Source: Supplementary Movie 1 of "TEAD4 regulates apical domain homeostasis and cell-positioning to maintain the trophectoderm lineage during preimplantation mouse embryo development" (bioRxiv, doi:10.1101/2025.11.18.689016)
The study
The authors inject siRNA into one blastomere of 2-cell mouse embryos, so that about half of the later cells form a marked clone, and test what TEAD4 does in the blastocyst, which has an outer layer (trophectoderm, TE) and an inner cell mass (ICM).

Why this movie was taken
It gives live examples of control and knockdown embryos from about the early 32-cell stage, after 48 h of culture. Three embryos are side by side: left, control siRNA (siNTC); middle and right, two siTead4 embryos. Upper panels: merged light-sheet fluorescence, shown as projections; magenta is membrane-Tomato in all cells, green is histone H2B-Venus in the nuclei/chromosomes of the injected clone only. Lower panels: brightfield of the embryos. Frames are 10 min apart for 16.5 h; the clock shows hh:mm after hCG injection, 89:00 to 105:30. Each embryo was imaged in 51 sections 3 µm apart. Scale bar 20 µm.

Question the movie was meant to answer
How do marked cells behave over this period, what positions do they occupy, and does this differ between control and Tead4-knockdown clones?

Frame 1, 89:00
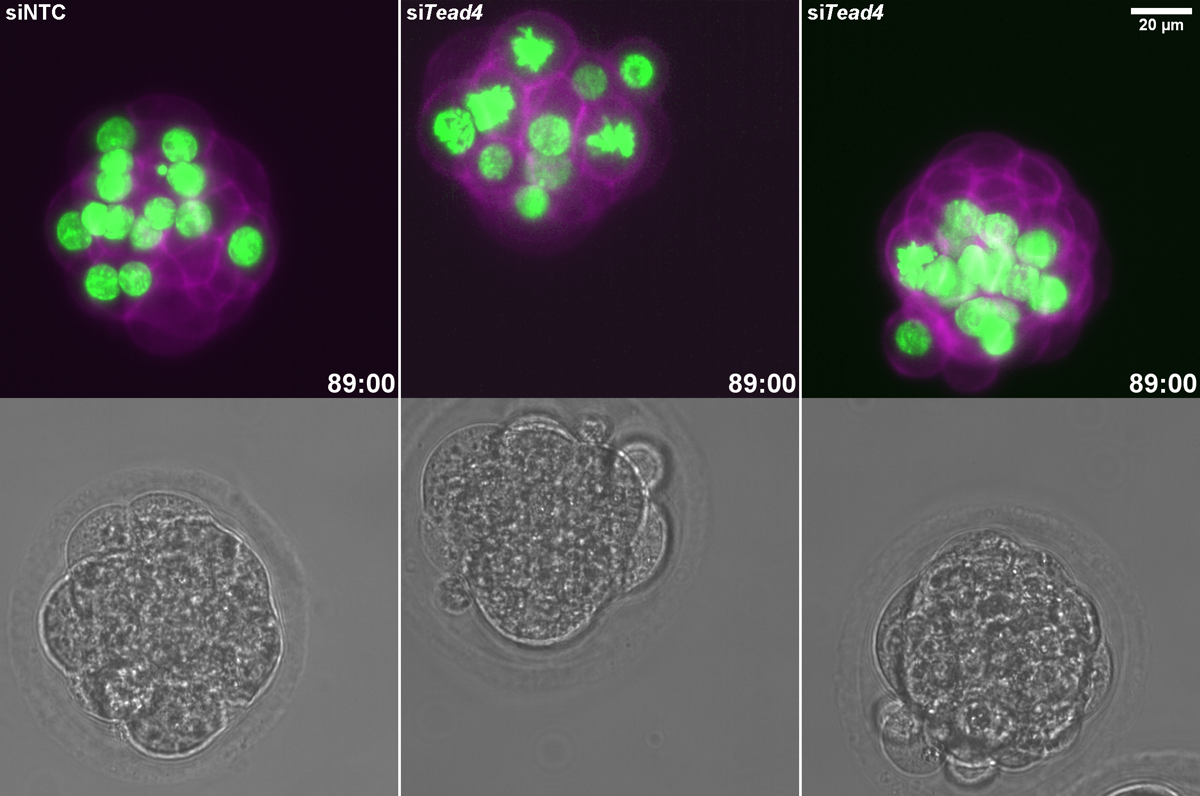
The mouse embryo here is choosing between its first two tissues. Outer cells, polarised and joined by tight junctions, normally become trophectoderm and pump fluid to open the blastocoel; inner cells form the ICM. In other work, polarity silences Hippo signalling in outer cells, so YAP enters the nucleus and, with TEAD4, activates trophectoderm genes such as Cdx2 and Gata3; inner cells exclude YAP. Knocking Tead4 down in one half-clone tests whether those cells need it themselves to take and hold outer positions beside uninjected neighbours.

All three embryos are still solid, compacted morulae inside their zonae, with no cavity in brightfield. The control clone has roughly 14 H2B-Venus nuclei, nearly all rounded and in interphase, consistent with about half of a 32-cell embryo. The middle knockdown clone has only about ten. Three are condensed into ragged chromosome masses and a fourth is clumpy, as in prophase, so the clone is probably still finishing its fifth cleavage. Tiny chromatin specks, perhaps micronuclei from earlier divisions, lie in both of these clones. In the right embryo, the knockdown nuclei cluster, one is mitotic, and one sits in a cell bulging from the surface. That clustering does not yet show internalisation, because in projection surface cells facing the camera overlie inner ones.

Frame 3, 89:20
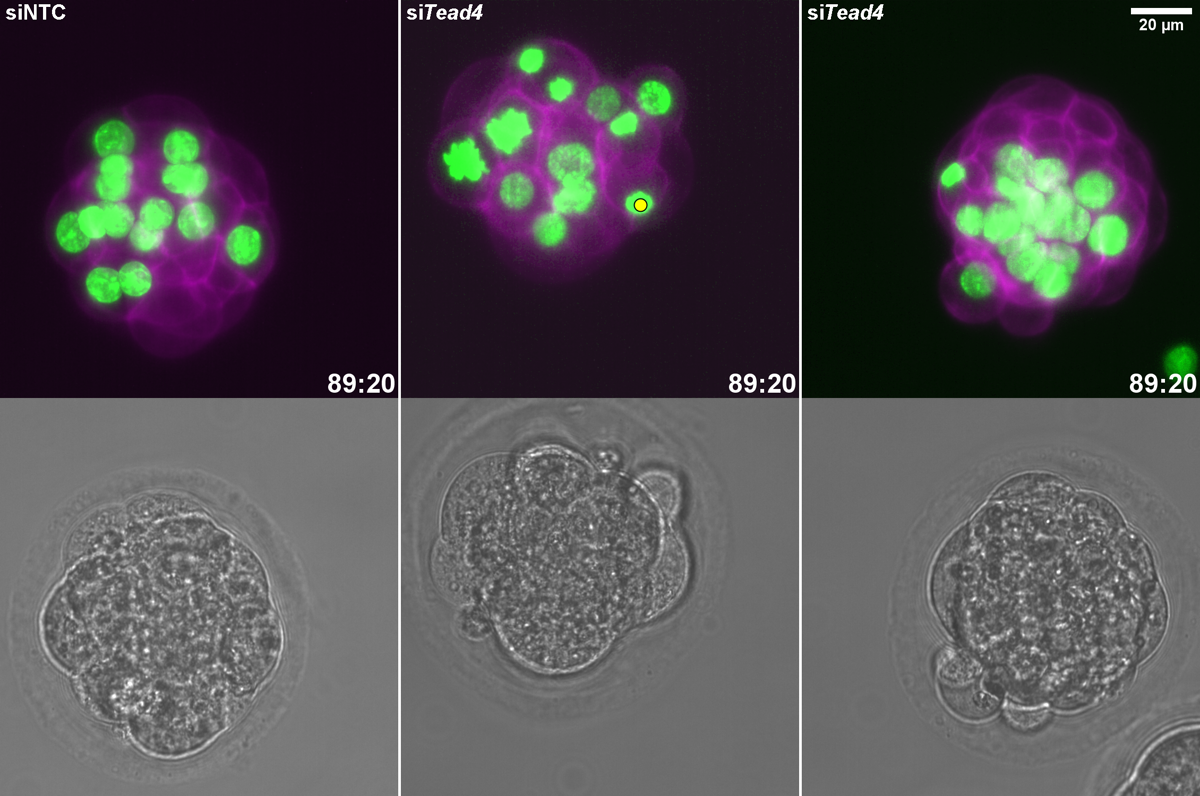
The knockdown clones are completing divisions, so cells lacking TEAD4 can still segregate their chromosomes. In the middle embryo, two of the condensed chromosome masses have each split within 10 minutes into a pair of small, compact sets, marking late mitosis. A third remains ragged and unsplit, and the neighbouring prophase nucleus has fully condensed. This clone has gained about two nuclei and is still dividing.

The authors' dot marks one daughter near the embryo's margin, with its sister nearly 30 µm away in projection. Spindle angle and cortical tension can influence whether daughters start outside or inside, but depth is needed to judge that here.

In the right embryo, the mitotic cell has also divided: one compact set lies at the surface, while its sister is hard to identify in the crowded clone. Control nuclei remain in interphase and hold their positions. No embryo has a visible cavity.

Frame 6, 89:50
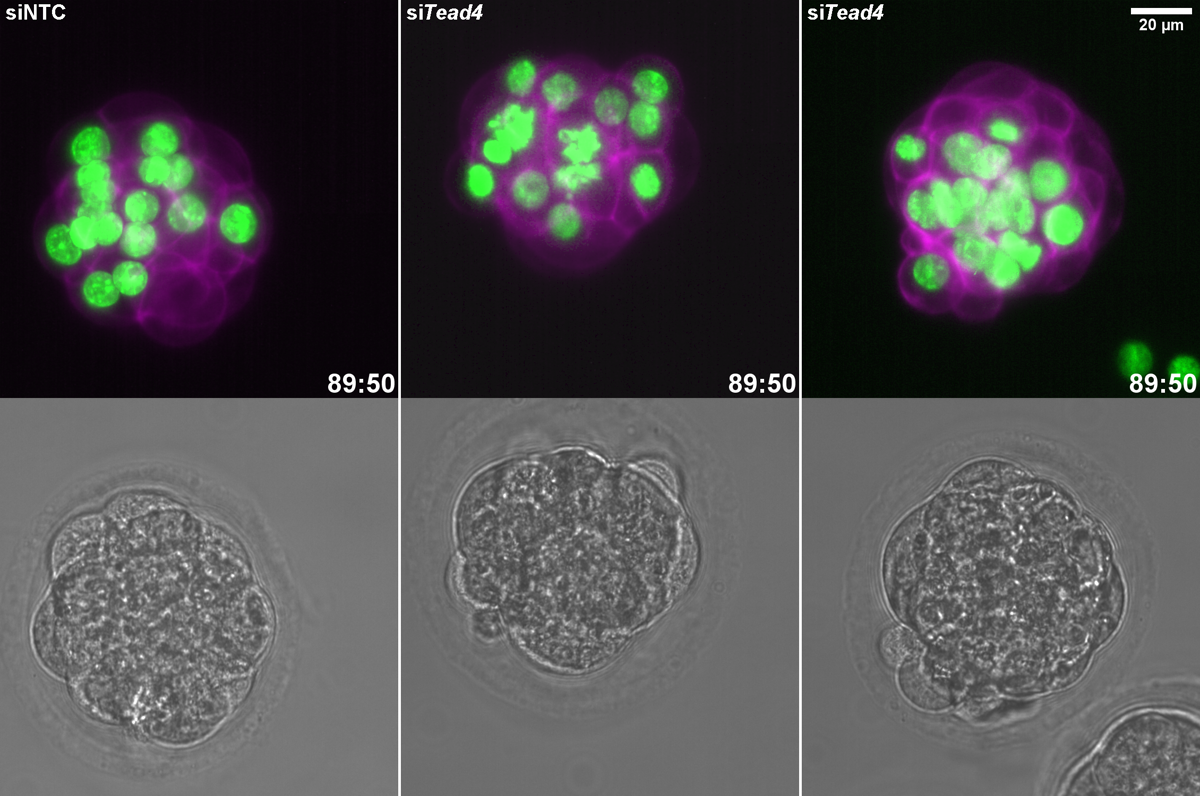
The right knockdown embryo is just starting to cavitate: brightfield shows a faint lucent slit, roughly 10 by 17 µm, beneath unmarked outer cells, which was not visible 10 minutes earlier. Its surface daughter is decondensing. Of at least two other knockdown cells with condensed chromosomes, one has probably just split, because a compact set now lies apart from the clone.

The middle knockdown clone is dividing in a staggered wave. Of its two ragged chromosome masses, the one that entered mitosis last has separated into two compact sets, while its neighbour, condensed since 89:00, stays unsplit. Two interphase nuclei at the clone's centre have since condensed, one after the other, so these cells have entered mitosis. The clone now has about 13 chromatin bodies, three still to divide, which would give about 16. That supports the earlier idea that it is finishing the fifth cleavage, behind the control, possibly through ordinary differences between embryos.

Daughters from the first divisions are mostly rounding up and decondensing, as expected on entering interphase. The cell that carried the dot remains near the margin, still rather compact, so this movie shows no inward movement by it yet.

The control clone stays in interphase, with nuclei keeping their arrangement, and neither of the other embryos has a cavity.

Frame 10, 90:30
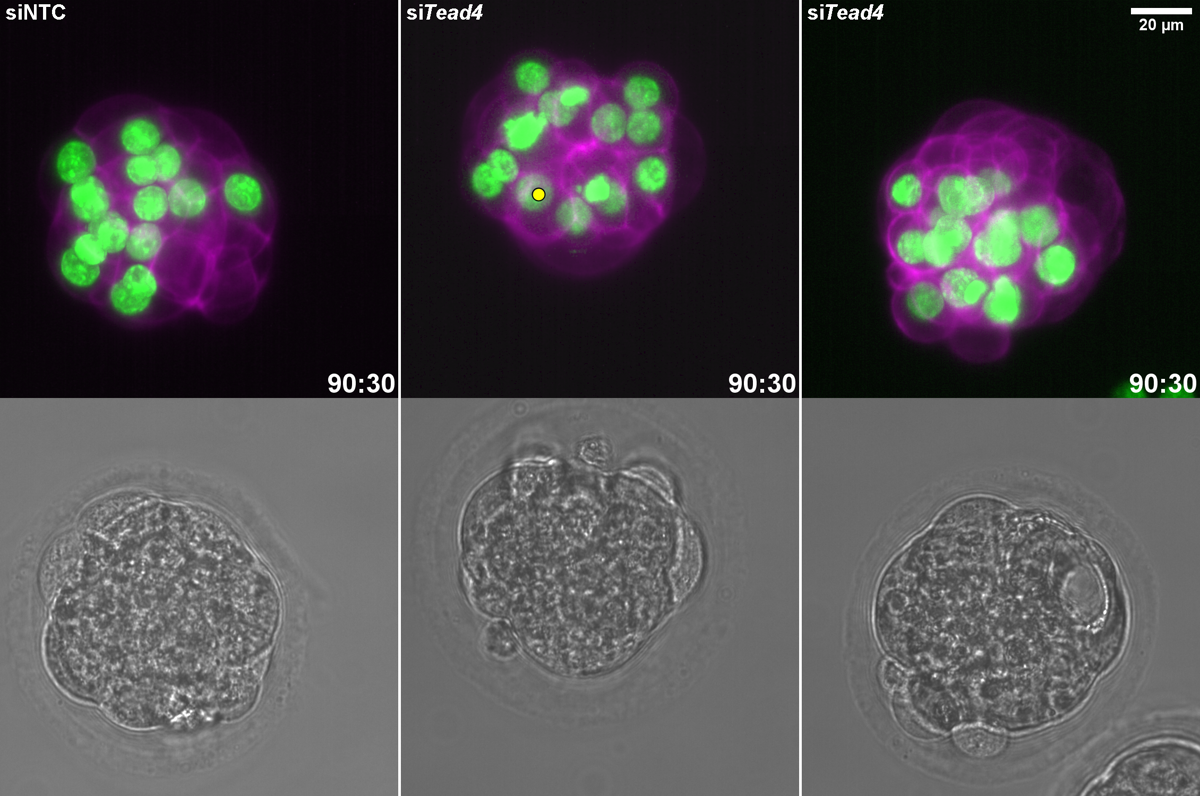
The right knockdown embryo is cavitating, so a half-clone lacking TEAD4 has not prevented fluid accumulation, although complete Tead4 ablation prevents mouse blastocyst formation in other work (PMC11463960). The lucent slit of 89:50 grows to roughly 15 by 22 µm by 90:30. In other work, outer cells drive water inward with Na⁺/K⁺-ATPase and trap it behind tight junctions. The pocket lies beneath membrane-Tomato cells with few or no H2B-Venus nuclei, while most of the clone lies away from it. Uninjected trophectoderm is probably doing most of the pumping, although a projection cannot exclude a marked contributor.

In the middle embryo, the two central mitoses appear to have divided, and one daughter is already decondensing. The chromatin speck beside them was already there at 89:00, before either cell condensed, so it is more likely an older fragment or micronucleus than a lagging chromosome from these divisions. The ragged neighbour has stayed condensed and unsplit since 89:00, at least 90 minutes, suggesting mitotic delay, but one cell cannot implicate TEAD4. The authors' dot has moved to a different, dimmer interphase nucleus away from the margin; the daughter it marked before is still at the margin.

Control nuclei remain in interphase, without a visible cavity.

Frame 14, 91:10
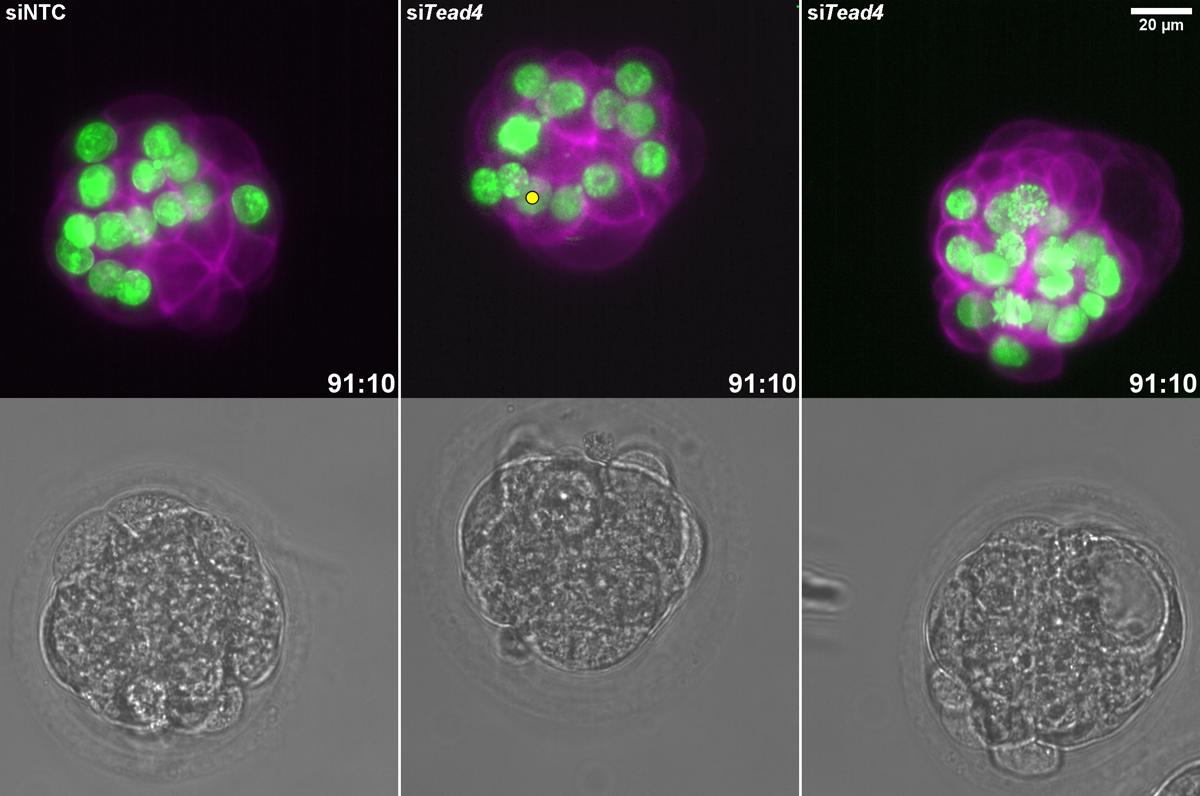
The right knockdown embryo keeps pumping fluid while its marked clone goes through a burst of divisions. The young blastocoel expands steadily from roughly 15 by 22 µm to about 24 by 34 µm. Its outer wall has stretched thin and shows no H2B-Venus nuclei, which strengthens the case that uninjected trophectoderm seals and inflates it. Within the clone, one cell divided by 90:40, and one daughter now decondenses in a protruding surface cell, so TEAD4-depleted daughters can still start outside. Another cell went from clumpy to fully condensed chromosomes within about 20 minutes and remains unsplit; at least two more nuclei are condensing.

In the middle embryo, the ragged mitotic mass has stayed unsplit for at least 130 minutes, making a mitotic delay or arrest more likely. The other nuclei have decondensed and the speck is no longer distinct. Only about 12–13 nuclei can be resolved, so my projected 16 is unconfirmed; overlap may hide some.

Control nuclei remain in interphase, without a visible cavity.

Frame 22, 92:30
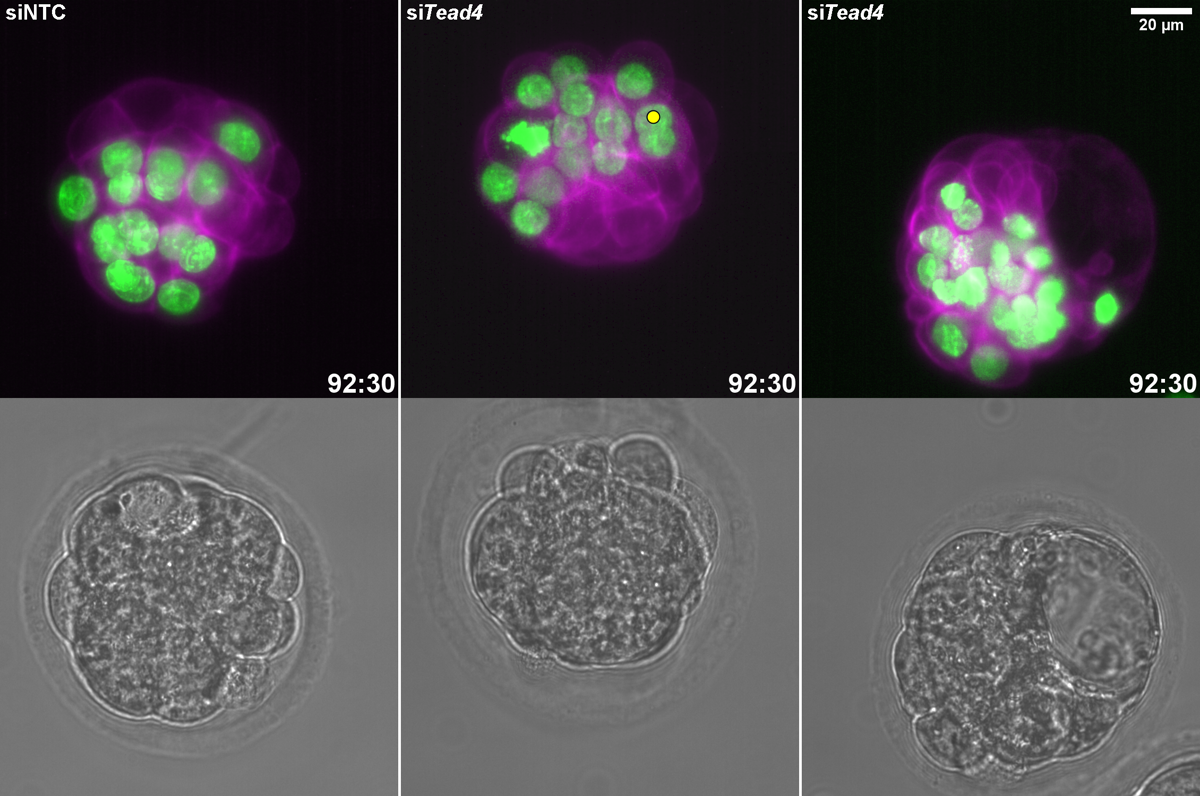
The right knockdown embryo keeps inflating while much of its marked clone passes through mitosis, probably the sixth cleavage. Its blastocoel expands to roughly 36 by 45 µm. A clone cell at the cavity's edge condensed its chromosomes at about 91:10 and lined them up in a plate by 91:50–92:10. By 92:20 its isolated chromatin had dropped to roughly half the area and brightness, so it has most likely divided. One compact daughter set sits at the outer margin beside the blastocoel, and its sister is probably hidden in the clone. The wall therefore no longer appears free of marked cells, and a TEAD4-depleted cell can still be outside, though depth is needed to confirm it.

In the middle embryo, the ragged mass is still unsplit after at least 210 minutes, favouring arrest over mere delay. About 14 chromatin bodies can now be resolved, nearer the expected 16, and no cavity is visible. Here and in the control, nuclei and embryo outline shift together abruptly, so whole-embryo rotation, not migration, explains the new arrangements.

Control nuclei remain in interphase. A rounded lucent area, roughly 24 by 18 µm, has come into view beneath unmarked cells; it could be a nascent blastocoel or a large cell in focus.

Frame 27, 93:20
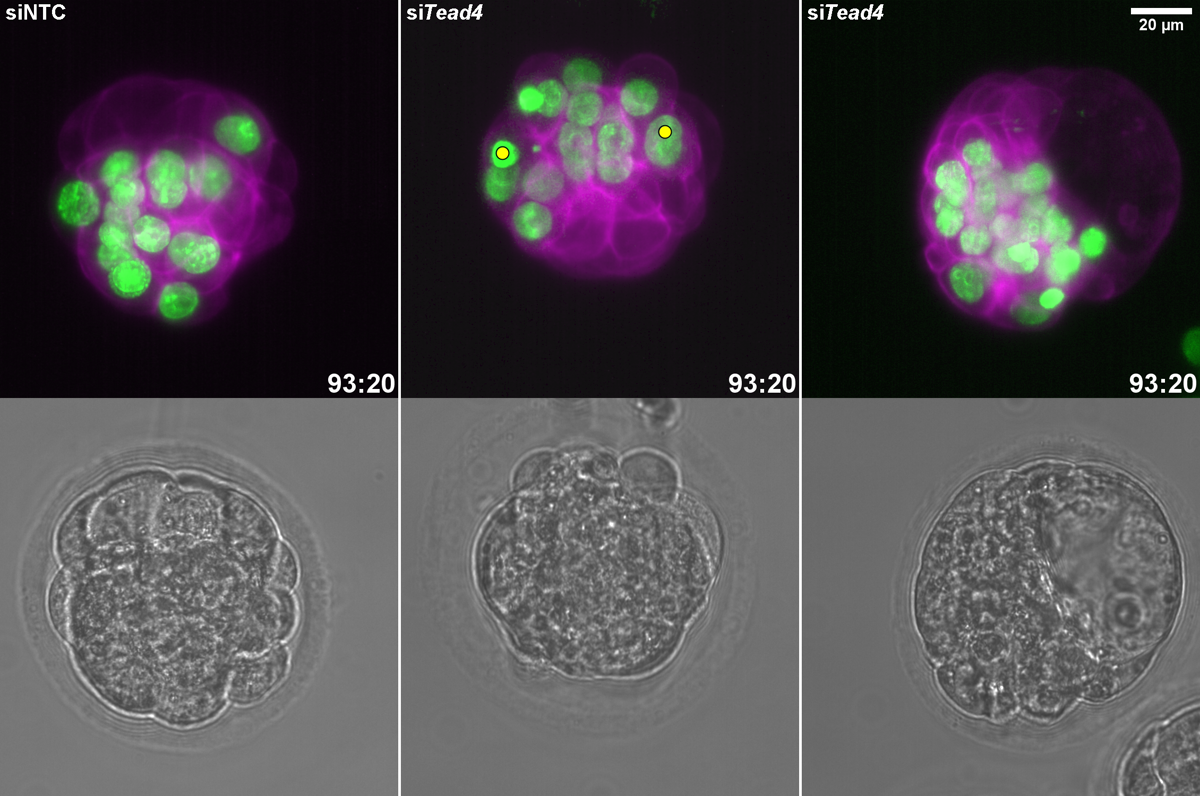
The middle knockdown embryo finally completes its long mitosis, so the ragged cell was delayed, not arrested. Its chromosomes, already condensed at 89:00, stayed unsplit for at least 230 minutes, lay scattered at 92:50, then separated by 93:00 into two masses that rounded up as compact daughters. A chromatin speck remains between them, probably a lagging chromosome or fragment left by poor alignment, which the spindle checkpoint may have been sensing. One cell cannot tie this to TEAD4. The dotted daughter lies near the margin.

In the right embryo, the mitotic burst is subsiding as most nuclei round up and decondense. One late cell splits between 93:10 and 93:20, apparently leaving one daughter near the surface and one deeper in the clone. The new outer daughter beside the cavity is still compact after about an hour. It now lies closer to the clone, possibly moving inward, although embryo rotation could mimic this. Pumping continues, with the blastocoel at roughly 45 by 55 µm.

Control nuclei stay in interphase. The lucent area beneath its unmarked cells has widened to about 45 µm across, in two adjoining compartments, which favours an opening cavity over a single cell in focus. The middle embryo has no cavity.

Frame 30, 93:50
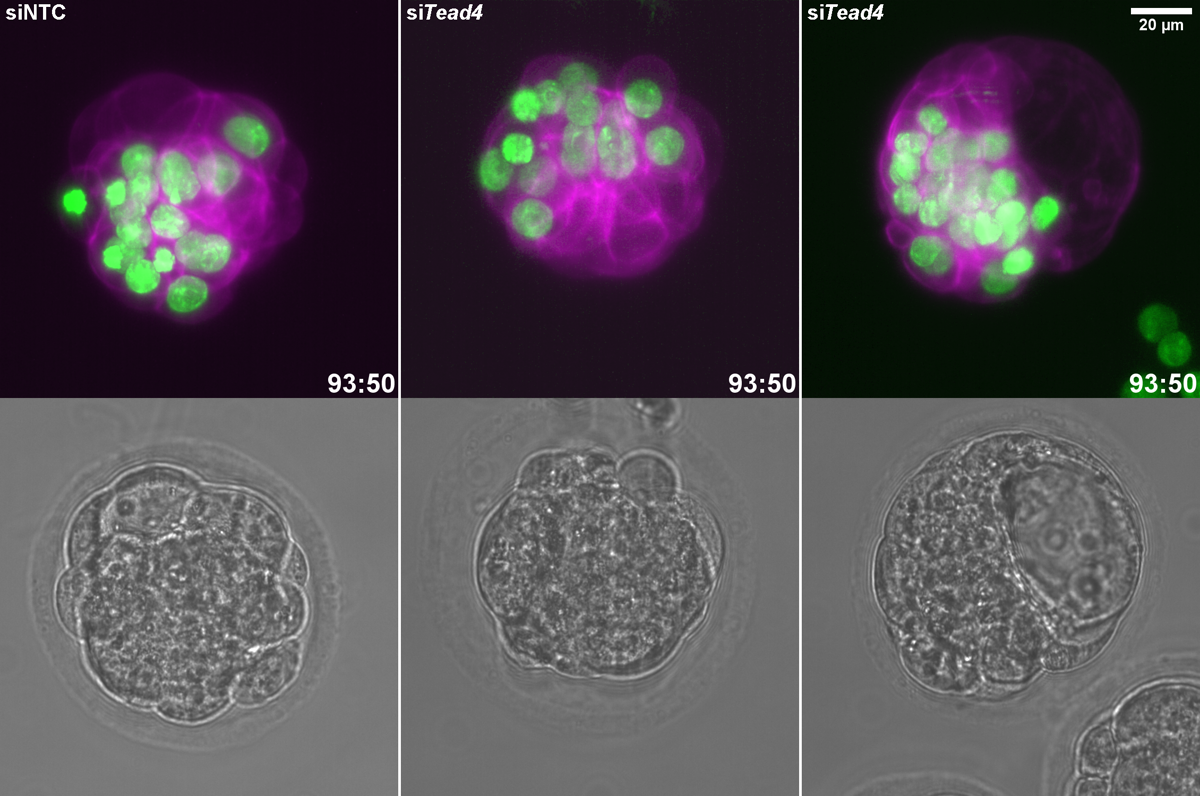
The control clone now enters mitosis, probably the first divisions of its sixth cleavage. Two of its cells, one protruding at the embryo's surface, have fully condensed chromosomes by 93:30. By 93:50 each ragged mass appears to have separated into two compact sets roughly 15 µm apart. Visible condensation to separation therefore takes only about 20–30 minutes, which sharpens the contrast with the mitosis of at least 230 minutes in the middle knockdown embryo, though most other knockdown divisions were also quick. The surface cell leaves one set at the margin and its likely sister nearer the clone, consistent with one outer and one deeper daughter, but projection cannot settle depth.

The control is also cavitating: its main lucent compartment, now about 30 by 20 µm, is smooth and sharply bordered, as a fluid-filled lumen would be, and lies beneath unmarked cells.

The middle embryo's delayed daughters are only starting to enlarge and regain texture about 50 minutes after separating, so they seem slow to decondense.

In the right embryo, the outer daughter beside the cavity stays compact and keeps its distance from the clone, so the inward movement I suggested is not supported. The blastocoel changes little in size as the embryo shifts.

